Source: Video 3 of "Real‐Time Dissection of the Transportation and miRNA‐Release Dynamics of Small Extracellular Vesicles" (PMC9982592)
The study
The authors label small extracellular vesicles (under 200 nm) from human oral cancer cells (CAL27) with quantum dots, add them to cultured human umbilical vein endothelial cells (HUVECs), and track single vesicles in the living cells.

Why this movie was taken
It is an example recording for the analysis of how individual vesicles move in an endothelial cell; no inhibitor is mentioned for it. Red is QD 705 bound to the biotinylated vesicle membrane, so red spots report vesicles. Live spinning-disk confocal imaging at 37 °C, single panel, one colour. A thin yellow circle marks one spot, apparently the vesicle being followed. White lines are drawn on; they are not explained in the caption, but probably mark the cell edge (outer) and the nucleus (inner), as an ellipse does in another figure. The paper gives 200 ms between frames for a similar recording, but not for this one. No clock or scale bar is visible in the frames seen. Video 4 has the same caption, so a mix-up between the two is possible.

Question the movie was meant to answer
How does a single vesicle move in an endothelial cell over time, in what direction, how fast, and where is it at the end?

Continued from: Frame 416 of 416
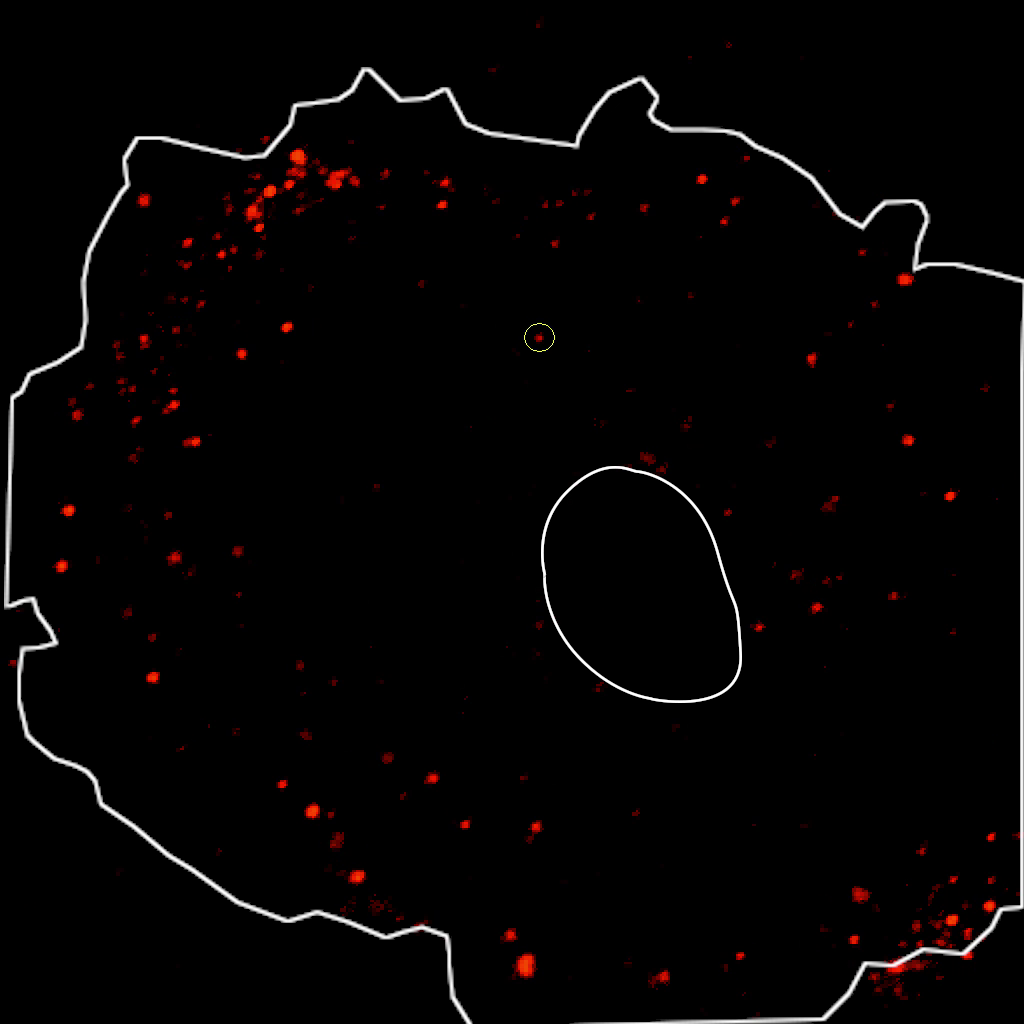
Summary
The endothelial cell carries tumour-cell vesicles individually, and most stay confined in its periphery. From other work, such vesicles probably ride inside endosomes, pulled by dynein and kinesin along microtubules; neither motors nor tracks are labelled here. The circled vesicle wandered locally until about frame 53, then ran parallel to the cell edge, paused, and ran again (frames 53 to 123). It left the crowded band in its longest run (frames 123 to 155), turned outward (155 to 176), then moved toward the nucleus (176 to 246). Holds, a short retreat and a brief restart followed (246 to 358), then a sideways run (to 383), a small inward step and a stall at the end. Alternating motors or changes of track fit this pattern best; opposing motors alone can produce runs, pauses and reversals in a purified system (PMC10662051). Vesicle signal beside the nucleus rose from almost nothing by about fivefold, levelling off near frame 300, but in only a few spots that brightened mostly in place. Every fifth frame of the file repeats its predecessor, so there are 333 distinct images; at 200 ms each, as in a similar recording, they would span about 67 seconds.

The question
The movie answers this partly. The vesicle moves in stop-and-go runs: confined, along the edge, obliquely inward, outward, then inward with reversals (frames 53, 155, 176, 216, 286, 383). Its net displacement is nearly 12 circle-widths. Its distance from the nuclear outline falls from about 12 to 5 circle-widths (frames 1 and 416), so it ends in the intermediate cytoplasm, about 0.6 of a nuclear length short of the nucleus. The authors' caption says that it finally reached the perinuclear region; that holds here only in a loose sense. The vesicle in Video 4, with the same caption, ends closer, about a fifth of a nuclear length away. Its fastest sustained pace is about 0.14 circle-widths per frame, or nearly 0.18 per distinct image (123 to 155), against almost no net movement during holds. Without a scale bar or confirmed frame interval, true speed is unavailable. One plane cannot show vertical movement, or prove internalisation.

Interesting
1. Repeated advances stopped about a circle-width or less from one dim vesicle that stayed in place throughout (frames 246 to 358). The carrier then went round it, passing just under a circle-width away, and stalled on its other side (frames 370 to 416). A microtubule crossing or an organelle contact holding both could explain this. The detour is clear; its cause is low to moderate in confidence, from one vesicle. Imaging tubulin and ER alongside the vesicles would test this.

2. The circled vesicle and a deeper one ran parallel to the edge (frames 86 to 123) before the circled one made clear inward progress. Curved peripheral tracks may carry vesicles sideways first. The paths are clear; the tracks are inferred. Labelled tubulin and EB3 would reveal track and polarity, while nocodazole or dynein inhibition should alter the runs.

3. Vesicle signal at the lower-right edge becomes denser inside the fixed outline until about frame 160, then levels off there, while signal just outside keeps rising, about sixfold by frame 321. This could be continuing surface capture, the edge advancing past the drawn line, or a cell neighbour. Confidence is high for the increase, low for its cause. Focus may contribute here and beside the nucleus, since vesicles in the lower-left band become fewer late on. Membrane staining, z-stacks and washing away free vesicles would separate these.

